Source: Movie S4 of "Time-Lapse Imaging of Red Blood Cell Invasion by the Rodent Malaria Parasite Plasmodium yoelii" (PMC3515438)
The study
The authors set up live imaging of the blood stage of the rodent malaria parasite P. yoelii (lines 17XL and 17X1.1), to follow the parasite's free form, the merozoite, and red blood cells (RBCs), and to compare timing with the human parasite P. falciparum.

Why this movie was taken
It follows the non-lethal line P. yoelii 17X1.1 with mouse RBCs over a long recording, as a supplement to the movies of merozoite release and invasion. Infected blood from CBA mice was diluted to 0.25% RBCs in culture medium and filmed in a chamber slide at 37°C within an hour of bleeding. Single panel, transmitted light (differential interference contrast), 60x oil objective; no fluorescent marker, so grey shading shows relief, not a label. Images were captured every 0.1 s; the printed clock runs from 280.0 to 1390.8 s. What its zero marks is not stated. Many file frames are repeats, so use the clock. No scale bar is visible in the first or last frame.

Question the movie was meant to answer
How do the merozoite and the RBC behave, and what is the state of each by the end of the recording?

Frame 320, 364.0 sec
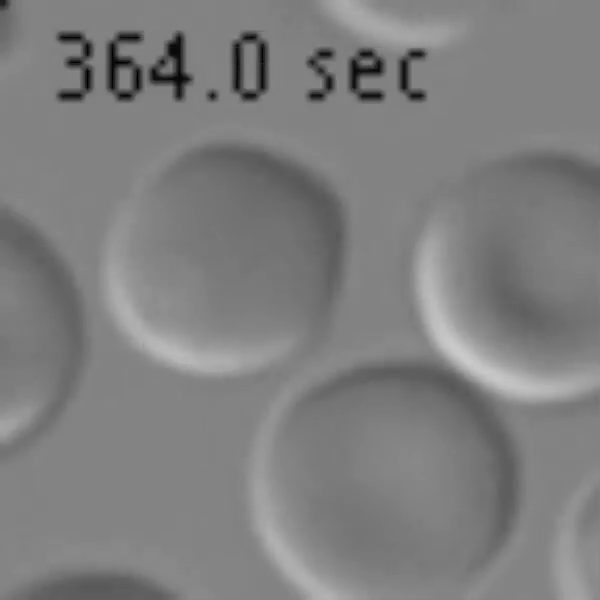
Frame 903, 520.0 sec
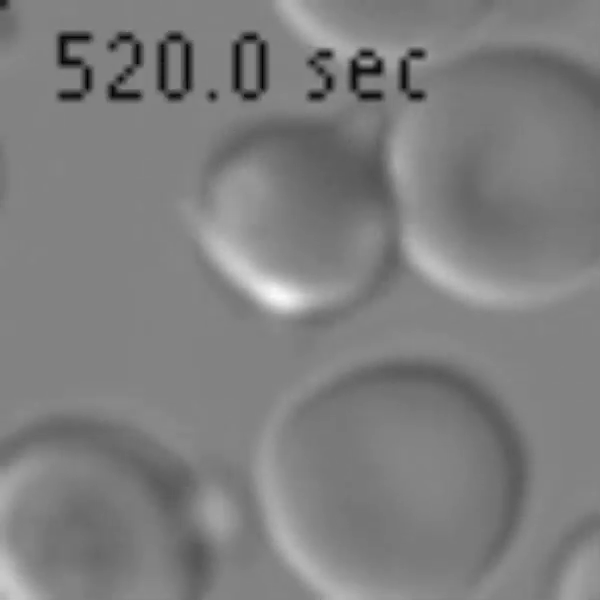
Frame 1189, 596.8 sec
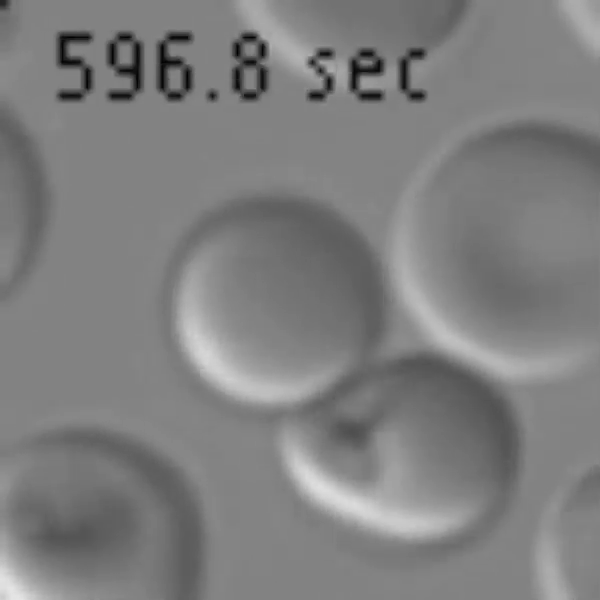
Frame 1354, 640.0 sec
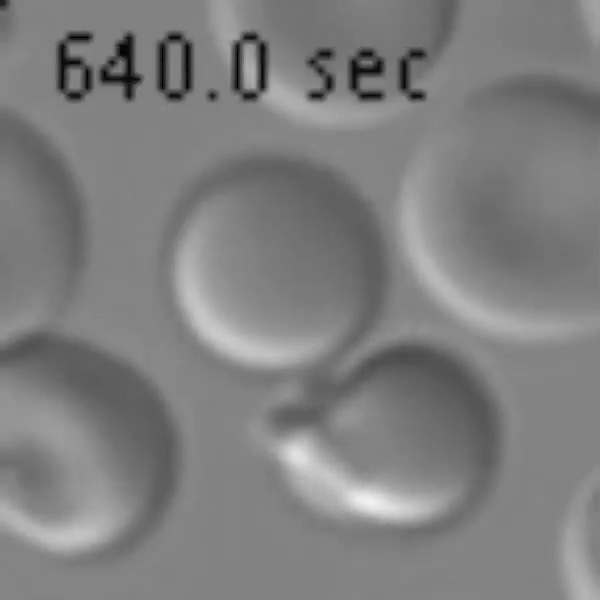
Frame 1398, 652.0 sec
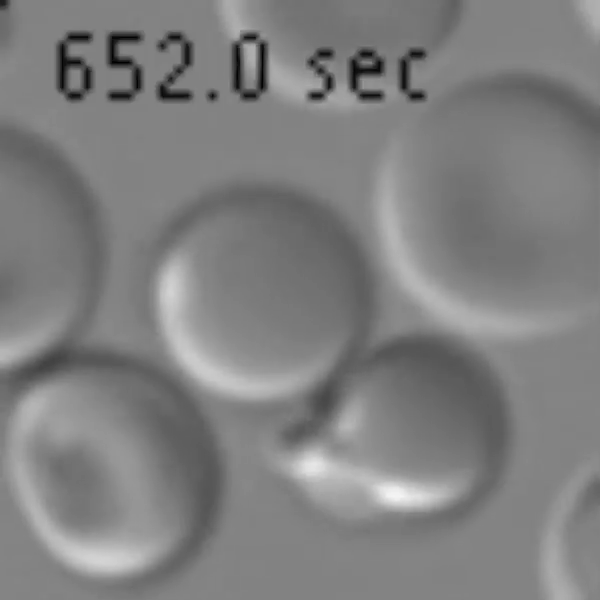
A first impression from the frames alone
Late-attacking merozoites may start invasion but fail to finish it. Seen: membrane folding begins at about 294 s in the first host and 537 s in the second, and both hosts end as ghosts. The later attack has two folding bouts, no resolved entry and a slower decline. The notes report from companion Movie S2 that an infected cell bursts at about zero on this clock. If these are its merozoites, they are about 5 and 9 minutes old. Known: in P. falciparum, invasive ability falls within minutes of release. Inference: an aged merozoite may still adhere, deform the host and discharge secretions, yet lack the motor power or protease activity needed to seal the membrane. That would make abortive attack and lysis a product of parasite age. Both cells lysed, so age cannot be separated from host or imaging effects here.

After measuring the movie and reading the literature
Two red cells lyse; parasite age unsupported
Two red blood cells attacked by malaria parasites at different times both burst, but the earlier attack is the paper's own example of a completed invasion, and two cells cannot show that the parasites were too old to finish.

The test this idea needs, outcome against merozoite age over many ruptures, cannot be run here. There are two attacks in S4 and one more in S2, all from one recording.

The events are real. In host 1 the fold is clear at 294 s; in host 2 folding starts at 537 s and comes in two bouts. Both hosts become ghosts, at about 669-690 s and 1175-1187 s. The clock zero holds: S4 is an enlarged crop of S2 (12 of 12 crops match), where an infected cell bursts at about zero. That the attackers came from this burst is likely, but I did not track them throughout.

The age explanation is not supported. First, host 1 shows entry: at 333-347 s the body sinks within a narrowing ring and leaves the surface, then the cell spikes and spheres. The paper prints this event as its example of 17X1.1 invasion (Fig 2B). So 1 of the 2 lysed hosts lysed after entry. Host 2's entry is unresolved.

Second, both attacks lie within the 74-713 s from rupture to attachment of merozoites that invaded (Table S1, n = 9). On the movie clock the second is in the upper quarter, so it is late but not out of range. The table does not say which hosts survived.

Third, appearance does not follow age. Merozoites at host 1 around 93-111 and 135-168 s caused no fold in the sampled frames, and an older one later did. A third cell, folding at about 249 s, shows a beak-like distortion like host 2's. It was unlysed at 625 s, about 376 s after folding, too early to judge.

Fourth, ages are uncertain by a factor of two. Fig 1B at 5.0 s matches the movie at about 10.4 s, and Fig 2B from '24' s onward also runs at about half the clock. These matches are by eye, and the earliest Fig 2B panels fit less cleanly. I cannot say which scale is right.

The paper already reports that most cells targeted by P. yoelii lyse after echinocytosis, cites this movie, and describes the parasite fixed to the ghost. The mechanism is untested. Failed sealing, as in P. falciparum without SUB2 (PMC7723409), is possible: in host 1 an attached body appears outside at about 657 s, shortly before fading. I saw no lysis of newly attacked cells in sampled frames of S1 or S3, which may end too soon.

Conclusion: lysis already reported in the source paper; an age effect is unsupported, though two cells cannot exclude it.

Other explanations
1. Ageing stops completion (first reader), about 7%. For: the later attack has two bouts, unresolved entry, slower lysis. Against: host 1 completes entry yet lyses; on host 1, merozoites present at about 93-111 and 135-168 s gave no fold in the sampled frames while the 287 s contact did (contacts not individually tracked); host 3, attacked earliest (fold about 249 s), shows indentation, relaxation and a long beak-like distortion like host 2's; Table S1 maximum 713 s. Caveat: Table S1 scores invasion, not host survival, so it does not refute an age effect on lysis itself.
2. Host or contact-site variation explains why hosts 2 and 3 look unlike host 1 (about 60%; compatible with the best explanation). For: 2 of 3 hosts look alike at very different clock times. Against: the body is partly hidden; n = 3.
3. Failed membrane sealing as the lysis mechanism (about 25%; also compatible). For: a body appears outside but attached at about 657 s in host 1, shortly before fading, and at about 1103-1113 s in host 2. Against: no marker, lysis follows minutes of echinocytosis, host 2's late body was not tracked and a free body passes at 820-844 s.
4. Light or chamber damage, about 10%. Against: most untouched neighbours in view stay intact (not counted).
5. At least one attacker from another rupture, about 15%: merozoites were not tracked continuously, so ages are inferred.

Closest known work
PMC3515438 (opened): nearest; the same film, lysis after invasion, and attachment times to 713 s. Left over: host 2's two bouts and unresolved entry, and the clock mismatch; neither is a biological discovery at n = 1.
PMC7723409 (opened, passages): P. falciparum without SUB2 lyses target RBCs after transient echinocytosis through failed sealing. Same outcome; different species, genetic cause, no age.
PMC10393984 (opened, passages): P. knowlesi contacts graded by deformation and outcome, 0-200 s after egress; no age-lysis result in passages read.
PMC5719419 (opened, passages): P. knowlesi merozoite half-life about 20 min; a long-lived P. falciparum line. Loss of viability with time is known; no lysis outcome in passages read.
PMC6148197 (search result only): Babesia invasion video.

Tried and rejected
Age as cause: not supported. S2 as an independent repeat: rejected, same recording. Texture SD as a fold detector: partly useful only; overlying merozoites at about 96 and 159-163 s raise it to 6.7-9.0 without folding. Host 1 as abortive at entry: rejected (Fig 2B). Printed clock as true age: doubtful, later figure panels give about half. Numerical matching of figure panels: not possible, figure files are not in the sandbox. S1 against Fig 2A looked about 1:1 by eye (not measured). Continuous tracking of each merozoite from rupture to attack: not done.

